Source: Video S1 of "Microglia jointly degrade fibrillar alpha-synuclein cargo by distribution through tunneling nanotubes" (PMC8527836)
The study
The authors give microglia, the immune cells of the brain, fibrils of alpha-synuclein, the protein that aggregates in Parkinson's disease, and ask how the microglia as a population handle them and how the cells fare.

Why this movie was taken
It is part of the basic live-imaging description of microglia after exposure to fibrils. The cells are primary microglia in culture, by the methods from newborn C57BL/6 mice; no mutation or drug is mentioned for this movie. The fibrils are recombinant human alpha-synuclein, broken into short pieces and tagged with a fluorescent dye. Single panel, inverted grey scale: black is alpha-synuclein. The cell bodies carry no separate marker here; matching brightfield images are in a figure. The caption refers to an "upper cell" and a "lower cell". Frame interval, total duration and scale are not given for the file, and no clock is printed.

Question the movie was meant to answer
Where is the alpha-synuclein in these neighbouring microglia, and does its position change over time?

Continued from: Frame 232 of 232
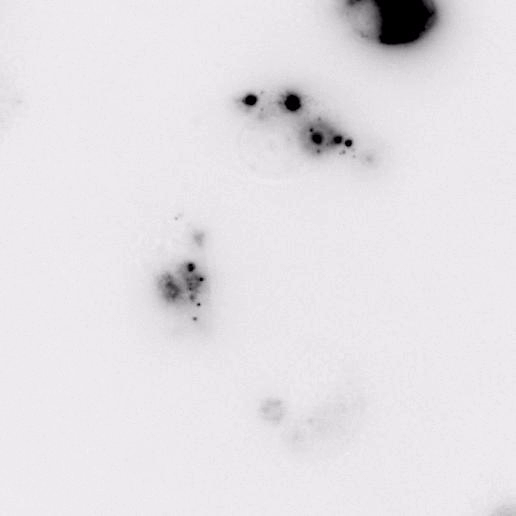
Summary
Microglia engulf alpha-synuclein fibrils and probably hold them in endolysosomes that motors move along microtubules. Times can only be given as frames, because the interval is unknown. At frame 1 uptake is already done: both cells carry deposits in body and processes, and small clusters lie between them where their faint cytoplasm meets. By frame 88 the process stores have moved bodyward as units, and a group that began beside the upper cell has joined the nearer puncta in one cluster by the lower cell's margin. The cluster turns back partly by frame 106 and resumes by frame 130, at the end of a narrowing neck of the upper cell. Between about frames 132 and 160 this contact thins to a thread and disappears. One punctum withdraws with the upper cell, while the main cluster stays at the lower cell's upper end. Throughout, deposits cluster and come apart again, which fits docked compartments better than complete fusion. By frame 232 the upper cell's stores are packed around an oval cargo-poor region, probably the nucleus, and the lower cell's processes have lost their visible outer deposits. Process shortening and dynein-driven transport probably both contribute. Focus drifts and is reset in single steps (frames 33, 65 and 97), which turns solid deposits into rings and back. Neither hollow vacuoles, filling nor digestion can be read from those changes.

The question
The movie answers this partly. It clearly shows that alpha-synuclein lies in discrete deposits in the bodies and processes of both cells, and that its position changes, mostly by gathering bodyward (frames 1, 88, 132, 190, 232). Cargo between the cells shows a net shift toward the lower cell, with reversals (frames 1, 88, 106, 130). It remains with that cell when the contact is lost (frames 132, 157, 188) and probably ends inside its upper end (frames 190, 199, 228). Transfer from the upper cell across the contact fits this path, but so does inward transport within the lower cell's own process. No frame shows a punctum crossing a boundary, and without a membrane marker the cargo's original owner stays unknown.

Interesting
1. The span of deposits in the upper cell shrinks by more than half between frames 1 and 232, and the lower cell's outer stores also draw in. Process retraction could reflect fibril stress or light damage. I am confident of the compaction, not its cause. A membrane dye, with unloaded and unilluminated controls, would test it.

2. The lower cell's few dense, round puncta at frame 1 give way to granular masses by frames 190 and 232. Its compartments may fragment or redistribute cargo, but focus drift is a serious alternative. Confidence is low. Confocal stacks with LAMP1 and a pH-insensitive dye would distinguish these.

3. An overloaded cell stays saturated while a nearby cell stays almost empty, so proximity alone does not visibly even out the load here. Uneven fibril contact, differing uptake capacity or missing connections could explain this. I am confident of the disparity, though the overloaded object's identity and viability are unverified. Viability and membrane dyes, plus differently labelled fibrils in co-cultured donors and recipients, would test it.

